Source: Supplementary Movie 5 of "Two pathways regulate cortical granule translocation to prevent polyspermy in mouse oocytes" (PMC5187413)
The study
The authors film live mouse oocytes maturing through meiosis in culture and ask how cortical granules, vesicles whose contents are released at fertilization to modify the zona pellucida, behave before fertilization. They perturb the cytoskeleton, motor proteins and Rab proteins.

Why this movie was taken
It tests Rab11a, a protein on another class of vesicles. The oocyte expresses Rab11aS25N, a dominant-negative form that blocks Rab11a function and is not itself shown. The single grey channel is fluorescent Rab27a (GFP-Rab27a in the authors' live imaging), used as a live marker of cortical granules, which appear as bright spots. One oocyte, one panel. Whole-cell movies are generally maximum projections of three 0.65 µm confocal sections; 180 frames from -00:55 to 14:00 (hh:mm) fit one every 5 min. Time zero is probably nuclear envelope breakdown, but the caption does not say so. No scale bar; the authors assume a 75 µm oocyte diameter in calculations.

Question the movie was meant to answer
When Rab11a function is blocked, what happens over time to the granules in the centre of the oocyte and to the signal at its cortex?

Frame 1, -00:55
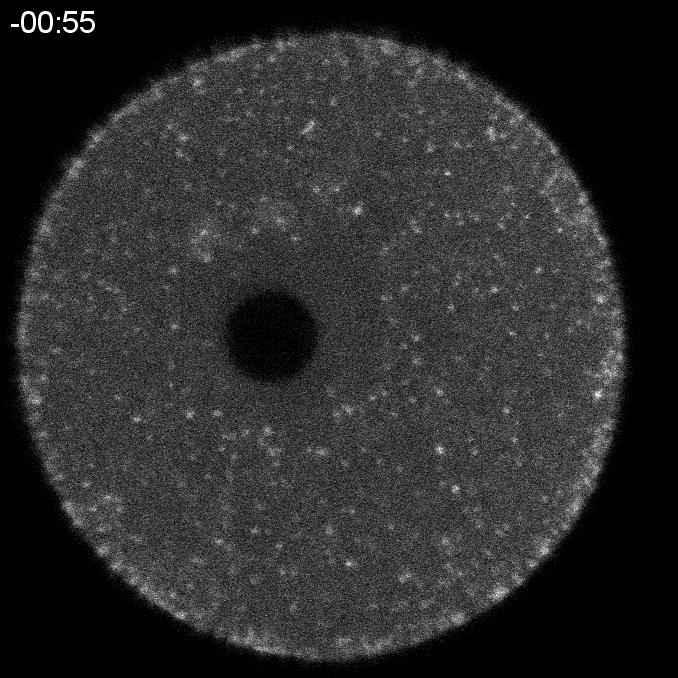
This is a fully grown mouse oocyte still in prophase I arrest, with its cortical granules marked by Rab27a. The granules are secretory vesicles that are held until fertilization, when their exocytosis modifies the zona pellucida and helps block further sperm. To serve that role, they must accumulate beneath the plasma membrane and stay unfused. In mouse oocytes, Rab11a-positive vesicles organise a dynamic actin network with myosin Vb and move outward along it. The experiment asks whether granules, which carry a different Rab, depend on those vesicles to reach the cortex; Rab11aS25N, unseen here, should block them.

The nucleus appears intact, as expected if time zero is nuclear envelope breakdown. The sharply dark sphere, about 11 µm wide on the assumed oocyte diameter, is probably the nucleolus excluding the marker; the smooth, granule-free zone around it is probably the nucleoplasm, where diffusible Rab27a can enter. Granules already form a nearly continuous, punctate layer at the cortex, while many others lie scattered through the cytoplasm, some close to the nucleus. This oocyte therefore starts with both a cortical store and an inner pool. A single frame cannot show whether the inner granules are moving, or whether Rab11a inhibition has already altered their distribution.

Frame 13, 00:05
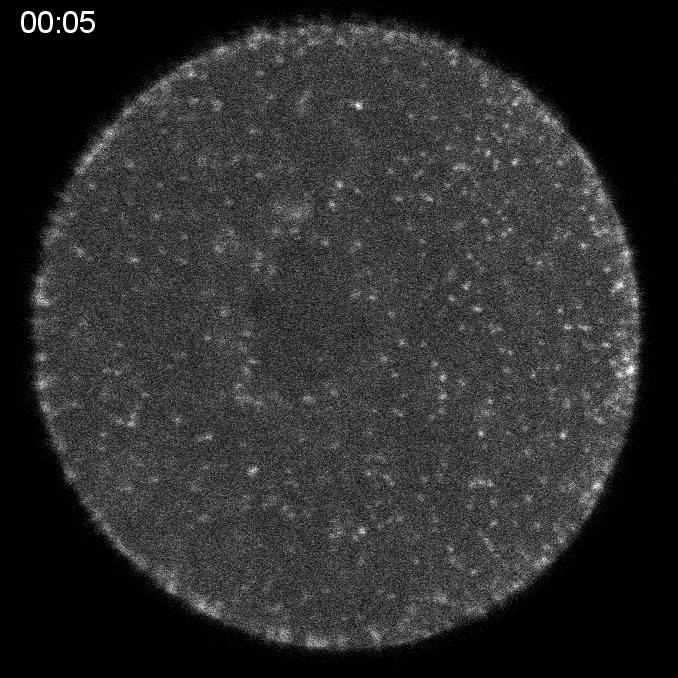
The oocyte has resumed meiosis: its nucleolus has disassembled, and the nuclear envelope has probably broken down, supporting the reading of time zero. The nucleolus stays sharply bounded and 10 to 11 µm wide until -00:10, is a blurred remnant about 5 µm wide at -00:05, and by 00:00 has left only a faint dark smudge, possibly condensing chromatin. The collapse therefore takes about 10 minutes after a long quiet phase. In mouse oocytes, Cdk1 activation drives this step by phosphorylating lamins and nuclear proteins. Blocking Rab11a evidently does not prevent it.

A slightly dim, granule-poor area remains where the nucleus was, about 14 µm across compared with more than 20 µm before, with granules along parts of its edge. Cytoplasm and granules are probably starting to enter, although the nucleus leaving the imaged plane could contribute to the shrinkage. Elsewhere, granules change position between time points but remain scattered, and the cortical layer persists without clear enrichment. No net outward clearing is evident yet; it is too early to attribute that to Rab11a inhibition.

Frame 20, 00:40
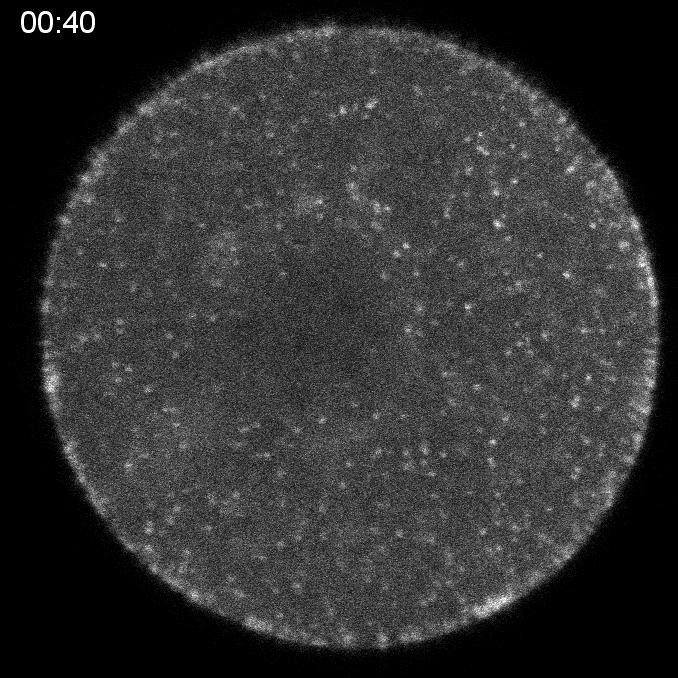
A compartment that excludes granules is forming where the nucleus was. After granules moved into the outer part of the former nuclear space, the clear zone is small and faint, about 14 to 16 µm across, until about 00:20. It is broader and better defined by 00:25, and roughly 20 µm long by 00:35, with granules along its rim and almost none inside. Its edge is less distinct at 00:40. The region is probably where microtubules are assembling around the chromosomes, since early spindles in mouse oocytes exclude many organelles. Darker patches within it between 00:25 and 00:35 could be condensed chromosomes excluding Rab27a, but neither is labelled, and a change of focal plane could contribute to the apparent expansion.

Outside this zone, granules rearrange between time points too much to follow individually, so they are mobile but show no clear outward bias. Many remain deep in the cytoplasm, and the cortical layer is not consistently brighter. Forty minutes after time zero, Rab11a inhibition still cannot be judged from this.

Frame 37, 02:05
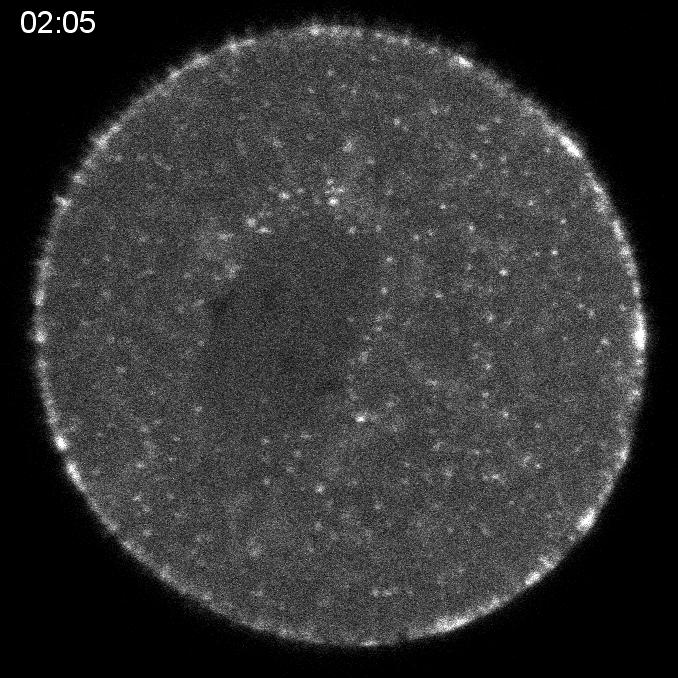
The cortical store is beginning to strengthen while the inner pool persists. At 00:40 the oocyte's right flank has a broad, diffuse edge with many granules just beneath it; by 01:35 its cortical Rab27a is a narrower, brighter line, and one patch there stays bright from about 01:25 to 02:05. The lower-left cortex brightens too, and cortical Rab27a in excess of the cytoplasm rises by about half between 00:40 and 02:05. Granules near the surface have probably been captured or clustered at the membrane. In melanocytes, Rab27a and its effector melanophilin recruit myosin Va to melanosomes (PMC7359353), so granules might retain some actin-based transport without Rab11a. A slight focal shift could also sharpen the edge.

Deep granules look somewhat sparser on the right, but many remain throughout the cytoplasm and around the central zone. In the study's control oocyte (Supplementary Movie 1), bright inner granules have already fallen to less than half by this time, while here they have barely changed, so clearing is probably impaired.

The exclusion zone has become better defined, about 27 by 17 µm. Small dark patches keep reappearing inside it in changing positions, strengthening the reading of chromosomes within an assembling spindle.

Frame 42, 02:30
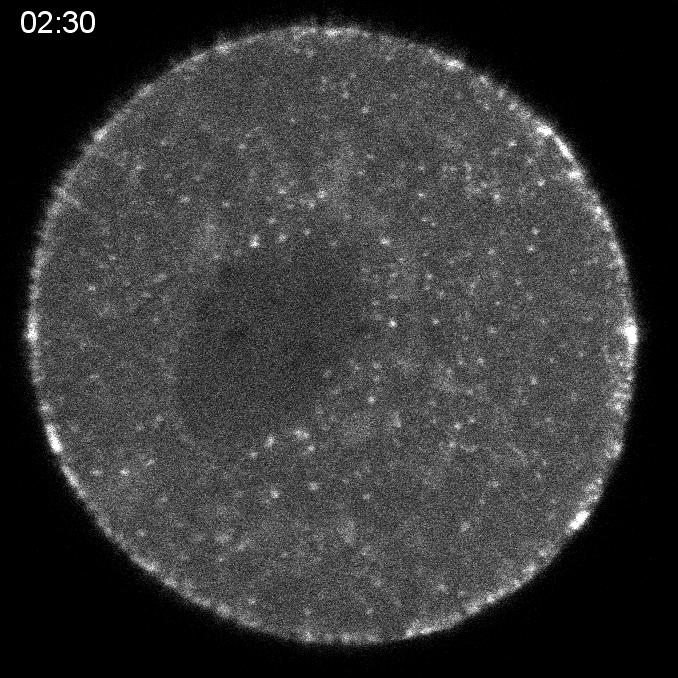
The cortical granules are now behaving as two populations, one held at the surface and one still mobile inside. Bright Rab27a patches on the right flank and its upper and lower shoulders keep nearly the same cortical positions for 25 minutes, while almost all inner granules rearrange between time points. Surface granules are therefore probably tethered, perhaps to cortical actin or the plasma membrane. The cortex holds its recent gain: it keeps the same contrast over the cytoplasm as at 02:05, although just below the right-flank patch the edge is broad and speckled again. Many granules persist at all depths, so movement continues without net clearing.

The exclusion zone keeps its size, about 27 by 18 µm, but stands out more sharply as a diagonal oval with granules lining its lower margin, consistent with a growing spindle surrounded by cytoplasm richer in Rab27a, though focus may contribute. A dark patch stays at its edge from 02:10 to 02:25, then fades. It could be a chromosome, since chromosomes in mouse oocytes gather around the early spindle's surface.

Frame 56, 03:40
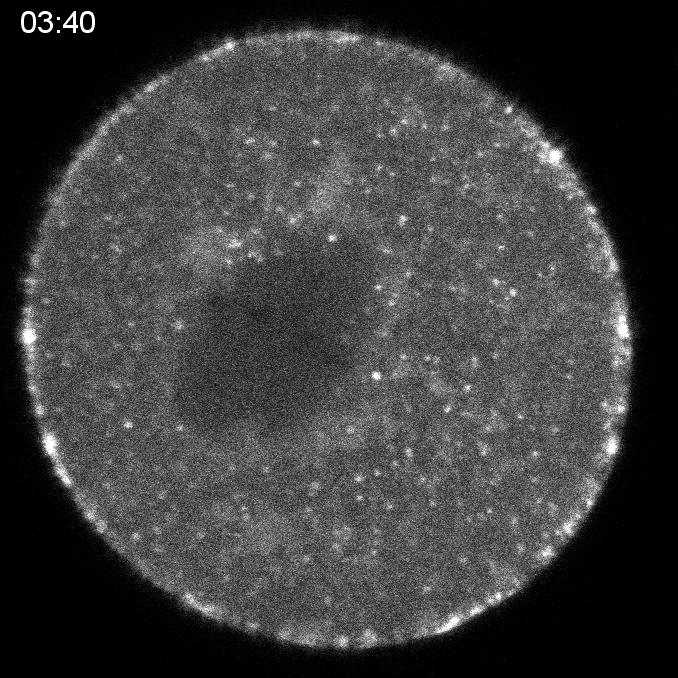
The oocyte is still holding granules at its surface while its inner pool moves about without draining. Rab27a patches on both flanks persist in nearly the same cortical positions through 03:40, extending the evidence for tethering to more than an hour. The cortex between them fluctuates without a further sustained gain. Inner granules rearrange between time points but remain at all depths, including beside the exclusion zone, where those along its lower margin have largely gone while others now sit along its upper margin. These granules are therefore probably passing the zone rather than anchored to it. In the study's control oocyte (Supplementary Movie 1), bright inner granules have dropped to about a third by now and the cortex has brightened far more, whereas here the inner number is at least that at the start. Persistent motion without clearing therefore fits a loss of outward transport.

Diffuse Rab27a clouds around the zone stay in place while granules move, so they are probably Rab27a on slower, larger membranes, perhaps Golgi-like clusters.

The presumed spindle region remains off-centre and shows no clear migration. Dark patches recur at its margins, notably on opposite sides at 03:15, compatible with peripheral chromosomes.

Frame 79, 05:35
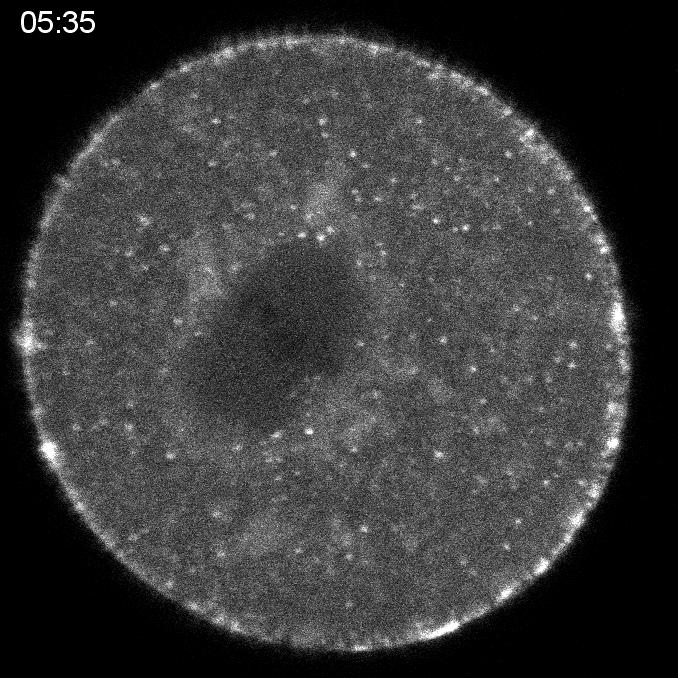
The oocyte is probably organising its chromosomes on a bipolar spindle while its inner granules still fail to drain. The Rab27a-excluding zone narrows into a smaller oval, from about 27 by 17 to 24 by 15 µm. The dark patches, at its upper-left edge around 04:00, extend into its middle from 04:35; by 05:35 they form a broken band across the short axis. That is where chromosomes would gather at the equator of a spindle lying along the long axis, although neither is labelled and focus may contribute. The zone stays about 6 µm off-centre; in the study's control oocyte (Supplementary Movie 1), the spindle has reached the cortex by about 05:15.

Most granules still change position between time points but remain at every depth, some at the zone's upper tip and lower margin. Most bright surface patches, including those on both flanks, endure for nearly two more hours, while the upper-right one fluctuates and is weak at 05:35; overall the cortex gains no sustained signal. The control interior is still largely cleared at this stage, so continued motion without net outward delivery supports impaired transport here.

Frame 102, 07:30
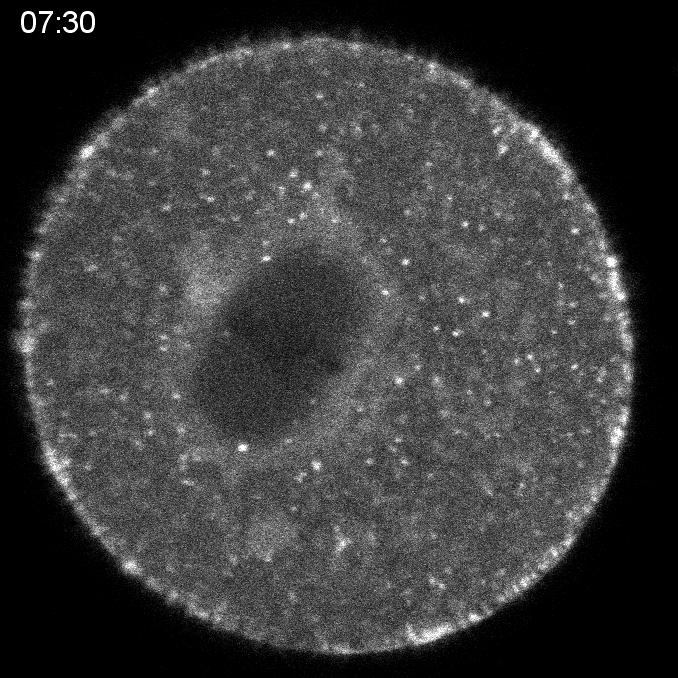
The oocyte now appears to hold a metaphase-like spindle in place while granules stay in the interior. The presumed spindle zone measures about 23 by 14 µm, and its darker material stays near mid-zone, strengthening the reading of chromosomes gathered at the equator. Its smoother margin is increasingly surrounded by a diffuse Rab27a mantle, clearest from 06:35 and now just over a tenth brighter than the cytoplasm. This may be Rab27a on membranes crowding around the spindle; ER-like vesicles form such a layer in mouse oocytes (PMC6959240).

The spindle shows no clear advance toward the cortex, about two hours after the control's had reached it. In mouse oocytes, Rab11a vesicles help drive spindle relocation through the actin network, so blocking them may hold back the spindle as well as the granules; timing varies, so this could still be delay.

Granules remain at all depths, including beside the mantle. Most still shift, but more of them now reappear in the same place five minutes later than at the start, so inner motion is probably weakening. The right-flank patch has crept about 4 µm along the cortex toward the upper-right shoulder, where signal strengthens with granules clustered beneath; the lower-left patch weakens. This suggests local redistribution rather than sustained net delivery.

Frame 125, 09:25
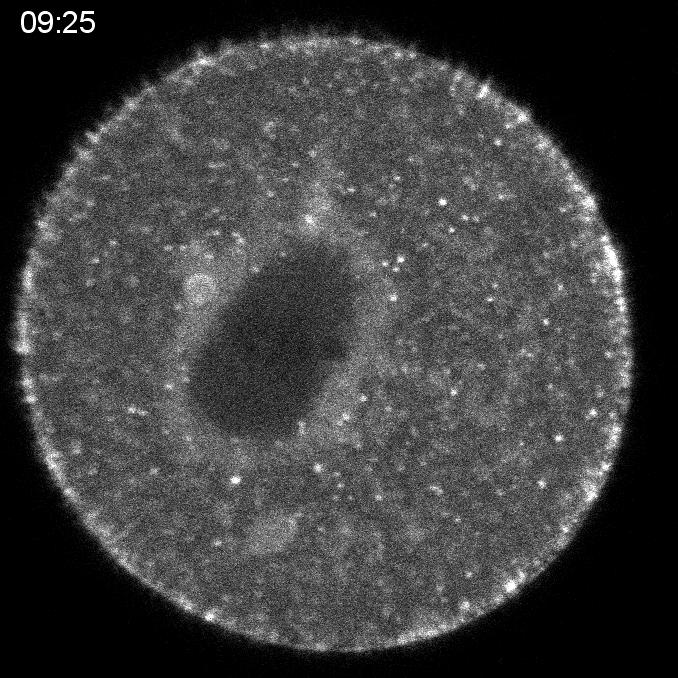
The oocyte is still holding its spindle and its granules in the interior, with no outward drainage more than nine hours after time zero. The presumed spindle zone remains about 24 by 14 µm and has not advanced toward the cortex. Dark, probably chromosomal material stays near mid-zone, most persistently at its right margin, with no sign of separation into two masses. This fits a metaphase-like state; anaphase often comes around now in untreated mouse oocytes, but timing varies.

Granules remain at all depths, including beside the spindle, and are becoming more numerous. Their motion keeps weakening: about half of the brighter ones now reappear in the same place five minutes later. The right-flank patch stays bright while creeping a further 4 µm or so along the cortex toward the upper-right shoulder, stops by about 09:05 and then spreads; the upper-right cluster breaks up. The surface store is still being rearranged without sustained gain.

Next to the spindle, one diffuse Rab27a cloud repeatedly resolves into a ring about 4 µm across. This weakens my Golgi-like reading for that cloud: it probably includes a large vacuole or endosome-like compartment, though any link to Rab11a inhibition is speculative.

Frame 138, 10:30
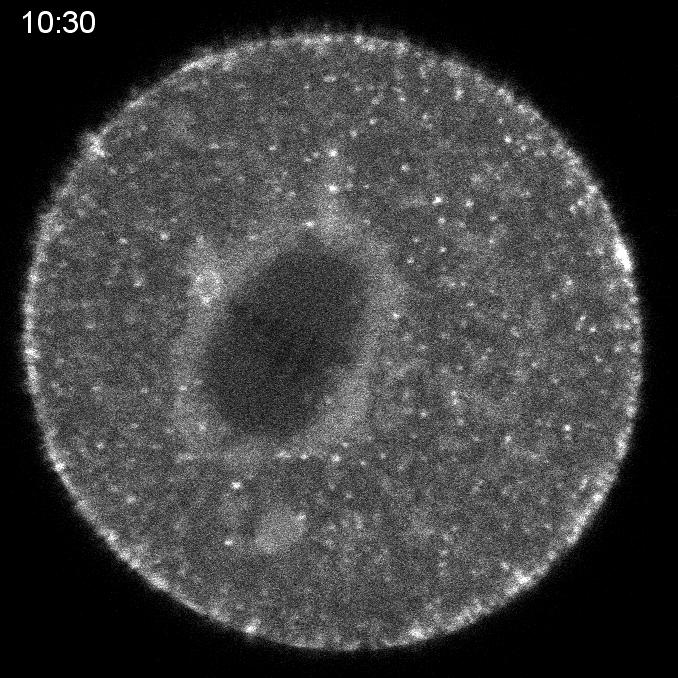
The oocyte remains in a metaphase-like state, with the spindle deep inside and the inner granule pool growing rather than draining at 10:30. The presumed spindle zone stays about 23 by 14 µm, its dark band still crosses the middle, and no anaphase separation or approach to the cortex is visible. The diffuse Rab27a mantle persists, about a fifth brighter than the cytoplasm, with an extension off the spindle's upper end, so membranes probably remain gathered there.

Many granules still change position, but about a fifth of the brighter ones stay near the same places across most of the hour, including one in the upper-right cytoplasm and another below the spindle. Almost none did so before time zero. If these are the same granules, they are locally confined rather than travelling outward, as expected if long-range transport is impaired; weaker stirring of the cytoplasm by actin and Rab11a vesicles could explain it, but neither is shown.

At the cortex, the right-flank patch alternately spreads and condenses, and an upper-left patch strengthens from about 10:10. These changes are local, with no general cortical gain.

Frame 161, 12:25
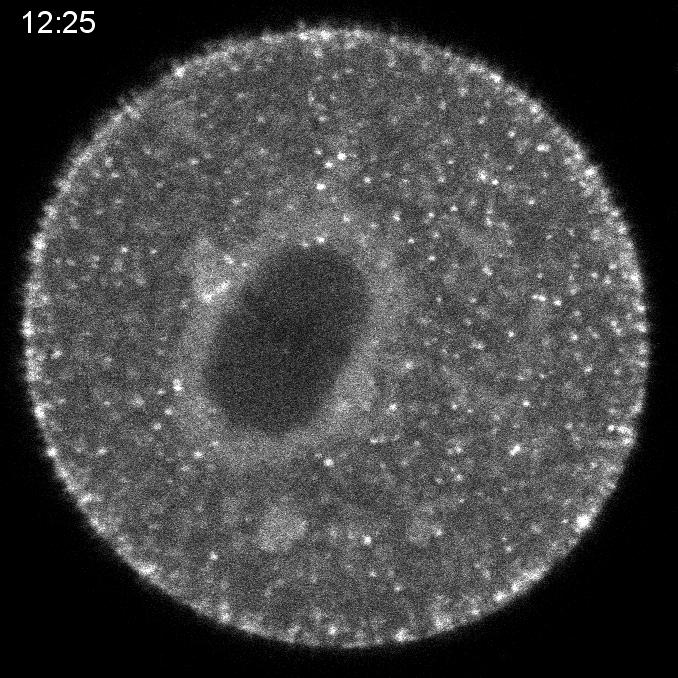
The oocyte still keeps its granules in the interior at 12:25, now in larger numbers, and its long-lived surface store is proving reversible. The right-flank Rab27a patch stretches along the cortex by 11:10, reforms as a cluster with granules beneath it around 11:45, thins to a line at 12:05 and is no longer distinct at 12:25. Tethering there is therefore long-lasting but not permanent. The granules may have dispersed along or beneath the membrane; local fusion or a focal change could also explain the loss. Elsewhere the cortex remains punctate, without a general gain.

Inner granules increase at all depths, especially between spindle and right flank, some still at the spindle mantle. New granules, return from the cortex or stronger labelling could explain this. The study's control oocyte (Supplementary Movie 1) also has many inner granules again by now, after earlier clearing, so this late abundance is weaker evidence for blocked delivery than the early failure to clear.

The presumed spindle zone remains deep and off-centre at about 23 by 14 µm. A dark, probably chromosomal band still crosses its middle, undivided. No anaphase separation or polar body is visible, whereas that control extruded one at about 10:35, suggesting delay or arrest.

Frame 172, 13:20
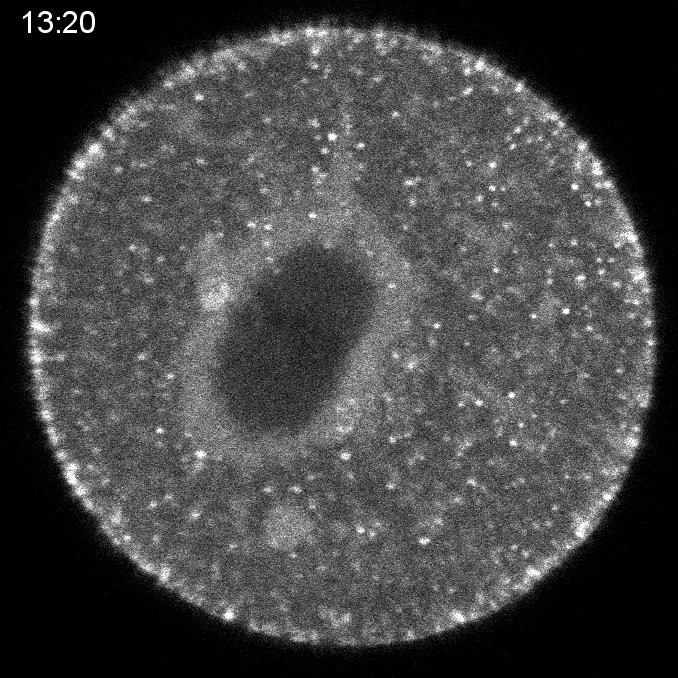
The oocyte still has its inner granules and its deep spindle at 13:20, well past the time when many untreated mouse oocytes would have extruded a polar body. The presumed spindle zone stays about 23 by 13.5 µm and off-centre. Its dark mid-zone band, faint in single time points, remains through 13:20, at times reaching out past the left margin. With no separation of that material visible, a prolonged metaphase-like state remains likely.

Rab27a granules remain at all depths, most densely between spindle and right flank, without net clearing; many still change position, while a growing share stay put. The right-flank cortical patch reforms by 12:45, weakens at 13:00, is bright again with granules beneath at 13:10, then partly disperses. Its return makes local fusion a poorer explanation for its earlier loss; granules probably regroup at a favoured cortical site, though focus may contribute. The cortex gains no general signal. Beside the spindle, the diffuse cloud rounds up again into a ring-like body, supporting a vacuole-like compartment.

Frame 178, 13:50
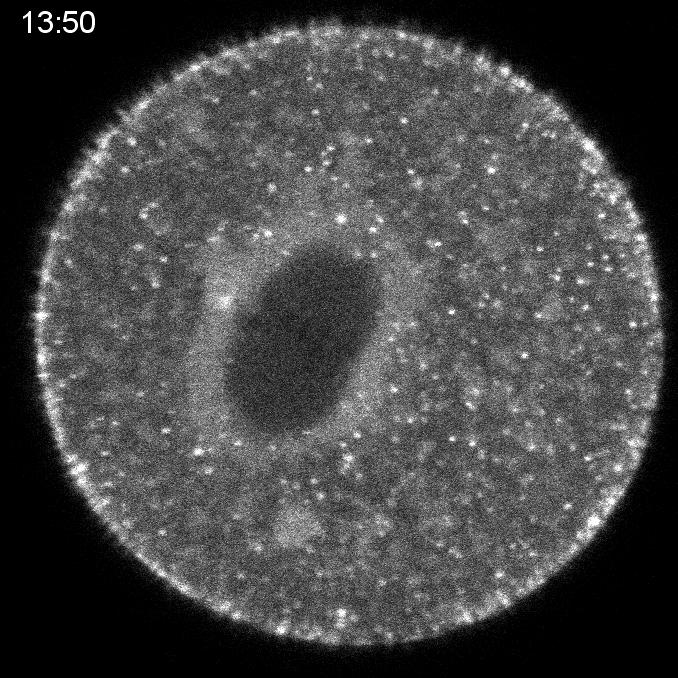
The oocyte is nearing the end of filming with its transport and division states unchanged: granules fill its interior without clearing, and its spindle stays deep. Rab27a granules remain numerous from the spindle mantle to the right flank, and the cortical layer stays punctate without a general gain. Some granules still move, so Rab11aS25N has not abolished all motion, but the mobile share has shrunk: about half of the brighter ones reappear in the same place five minutes later.

About a quarter of the brighter inner granules stay locally held. A bright one at the mantle's lower-left edge recurs in nearly the same place throughout the half hour, perhaps caught in membranes around the spindle. Small cortical clusters come and go at two sites, the right flank and the upper-right shoulder about 10 µm away, so granules gather locally but briefly.

Dark, probably chromosomal material recurs at the spindle's left mid-margin without separating, so metaphase-like arrest or delay remains likely. The ring-like body there becomes a diffuse cloud with a compact bright spot, so the vacuole interpretation remains uncertain.

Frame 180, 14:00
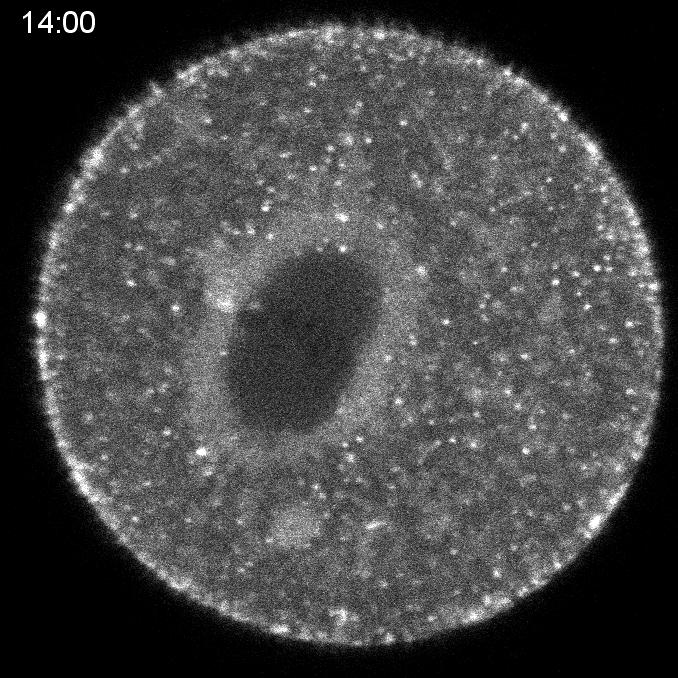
The oocyte ends filming with its inner granule pool retained and enlarged, a punctate cortex with no clear recent gain, and a deep spindle. Rab27a granules remain at all depths at 14:00. Two between the spindle and right flank stay near the same places throughout, as does the bright one at the mantle's lower-left edge, while neighbours shift. Failure to clear is what I would expect if granules need Rab11a vesicles for long-range outward transport. The study's control oocyte (Supplementary Movie 1) also has many inner granules this late, so the main support comes from the first hours, when it cleared and this one did not. The cortical layer was already present at the start, so Rab11aS25N probably limits further filling rather than dispersing stored granules.

The presumed spindle still measures about 22 by 13.5 µm, with no polar body visible, fitting metaphase-like delay or arrest. From 13:55 its left margin is notched beside the diffuse Rab27a cloud, just where the dark mid-zone band reaches the edge. The band's end may protrude past the margin, as a chromosome at the edge of the plate would; membranes pressing in or a focal shift are alternatives.

